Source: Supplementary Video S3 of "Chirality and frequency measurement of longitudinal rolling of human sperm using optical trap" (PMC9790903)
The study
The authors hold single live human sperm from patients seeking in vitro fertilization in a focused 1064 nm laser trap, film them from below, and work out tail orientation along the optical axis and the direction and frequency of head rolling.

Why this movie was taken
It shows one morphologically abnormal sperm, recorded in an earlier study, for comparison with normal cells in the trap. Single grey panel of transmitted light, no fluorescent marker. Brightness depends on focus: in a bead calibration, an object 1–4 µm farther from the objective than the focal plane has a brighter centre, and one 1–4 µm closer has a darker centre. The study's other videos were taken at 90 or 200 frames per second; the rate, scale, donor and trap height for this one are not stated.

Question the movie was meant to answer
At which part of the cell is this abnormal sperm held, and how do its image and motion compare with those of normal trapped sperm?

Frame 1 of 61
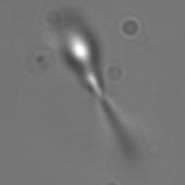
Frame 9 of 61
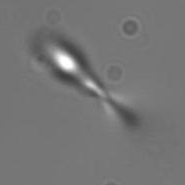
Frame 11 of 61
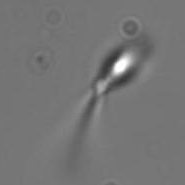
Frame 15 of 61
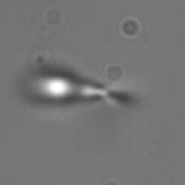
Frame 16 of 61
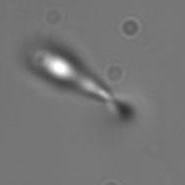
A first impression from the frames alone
Two poses alternate at similar swivel angles, hinting at a second rhythm such as rolling of a bent cell. Seen: at similar head directions the cell takes two opposite shapes. Either the tail is long and the head lies closer to the focus crossing (frames 1, 28, 49, 50), or the tail is a short dark taper and the head lies clearly farther from the crossing, with a two-part bright segment (frames 16, 36, 56; frame 9 is between). In successive turns the order is roughly long, medium, short, long, short, long (beside the neighbour), long, short. Front and tail reach change in opposite senses. Inference: tail pitch is only partly locked to the swivel, which qualifies the earlier notes. A bent cell rolling about its long axis would do this: one roll phase lays the front flat and the tail steep, and half a roll later the reverse. It could be the missing readout of rolling. A flagellar beat out of step with the swivel, or the cell sliding axially through the trap, would also fit.

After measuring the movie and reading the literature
Trapped sperm's tail tilt varies between similar turns
One deformed human sperm swivelling in a laser trap does not repeat the same shape on each turn: at similar head directions its tail ranges from long and shallow to short and steep, but a clip of about eight turns cannot show whether this comes from rolling, tail beating or the cell sliding in the trap.

What cannot be tested comes first: the frame rate is not stated, no roll marker exists and only one focal plane was filmed, so the cause stays open. One cell, one movie.

This abnormal human sperm is held at its midpiece and swivels in the trap, bright head on one side and dark tail on the other. The first reader saw two opposite shapes at similar head directions and suggested a second rhythm such as rolling of a bent cell.

The variation is real. I measured all 61 frames and compared head-aligned strips. In the named sector, visited by 15 frames in 8 turns, 6 frames (all those of 3 turns) have a short dark tail, 6 a long faint one and 3 lie between. At overlapping angles, the short tails are darker even when measured from the fixed trap point (p=0.002, 6 against 6), and the head lies farther from the focus crossing (68 vs 53 px). Swivel angle leaves 40-84% of the variation in the tail measures unexplained. The tail is thus only partly locked to the swivel.

Three parts of the note do not hold. "Two poses" is too strong: three of four measures fit a continuum. The opposition of front and tail reverses outside the sector and, within it, vanishes when the tail is measured from the trap point (rho -0.13), because both original measures share the crossing. The crossing is also only where the cell meets the focal plane; the head itself keeps nearly the same distance from the trap (p=0.13).

Nor is a rolling rhythm established. After removing swivel, crossing distance peaks near 0.10 cycles per frame (p<=0.003), distinct from the swivel at 0.131. Tail extent peaks at 0.046 (p=0.017, uncorrected, three cycles). But tail darkness from the fixed point and head width show no significant peak, and the whole pose does not recur above chance. Injected rhythms as strong as the residual were always recovered, weaker ones in 35-70% of trials.

The simplest reading is that flagellar bending, perhaps with body roll, adds to the swivel; sliding along the beam is not excluded. Known sperm biology predicts such extra variation. The source paper gives this clip one sentence but says that trapped sperm may both roll and precess; Figures 1 and 2 do not show this cell. All four other movies hold the head, so the observation cannot be repeated there.

What is left as new is a small, unreported detail of a known kind of motion in one cell.

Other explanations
1. Clean second rhythm = rolling of a bent cell. For: D residual peak 0.10 (p<=0.003); tail extent from the trap point peaks at 0.046 (p=0.017), near half of it; short poses near frames 16, 36, 56. Against: only 3 slow cycles; p of the tail peak is uncorrected; fixed-point darkness has no peak (p=0.42); head width, the natural roll readout, has none and is confounded with defocus (rho -0.87 with peak intensity); no whole-pose recurrence; the 2:1 ratio was noticed afterwards; poses not clearly discrete. About 0.2.
2. Axial sliding or bobbing through the trap. For: the crossing is an optical mark, so sliding moves it; over all frames tail centroid and D rise together (rho +0.67, n=59). Against: in the sector, head distance and intensity do not differ (p=0.13, 0.94, n=6 per group, a weak test). About 0.25.
3. Neighbouring object disturbs the pose. Against: variation is present before frame 25; sector results hold without frames 38-46. As full cause 0.03.
4. Measurement error. Shared end point did create the apparent opposition of reach and D, so this explains that part of the finding. It does not explain the pose difference visible in the strips and in fixed-point darkness. 0.05 for the whole.
5. Aliasing of a fast beat into an apparent slow rhythm: compatible with all of the data, inseparable at an unknown frame rate; part of the leading explanation.

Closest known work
NEAREST: PMC9790903 (opened in full): same clip; states rolling plus precession for trapped sperm. Left as new: only that in this one midpiece-held cell tail pitch varies at the same swivel angle, with numbers. It cites Chow 2017 (rose-curve head path) and Schiffer 2020 (4-8 Hz rolling), which I did not open.
PMC11809349 (opened at passages): simulations in which helical beating drives head precession with loops, like a spinning top. Same: superposed rotations; differs: free-swimming model, no trap.
PMC5680276 (opened at passages): head-tethered human sperm, rolling prevented, beat about 20 Hz, turning up to 0.5 Hz. Same: beat and turning differ in frequency; differs: planar, glass-tethered.
PMC3926395 (opened at passages): rotation of trapped sperm from controls and infertile men, held by the head; no tail-pitch or two-rhythm analysis in passages read.
PMC10400645 (opened at passages): head rotation of trapped sperm by deep learning; no two-rhythm analysis in passages read.
PMC10729817 (opened, passages uninformative; abstract used): 4D head rotation of free human sperm.

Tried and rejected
First crossing tracker (55 px cap, ridge-following tail) failed in many frames; replaced. Opposition of front and tail: rejected as general, and in its own sector not found with a crossing-free tail measure. Two discrete poses: only 1 of 4 measures bimodal. Head width as roll readout: confounded with defocus. Whole-pose recurrence: lag 40 looked striking by eye (frames 13-16 vs 53-56) but z 2.5 is under the 3.2 limit. Within-turn persistence: variance fraction 0.18-0.25 vs 0.50 by chance, p=0.07-0.10. Swivel-speed modulation: no peak (p 0.42-0.58).

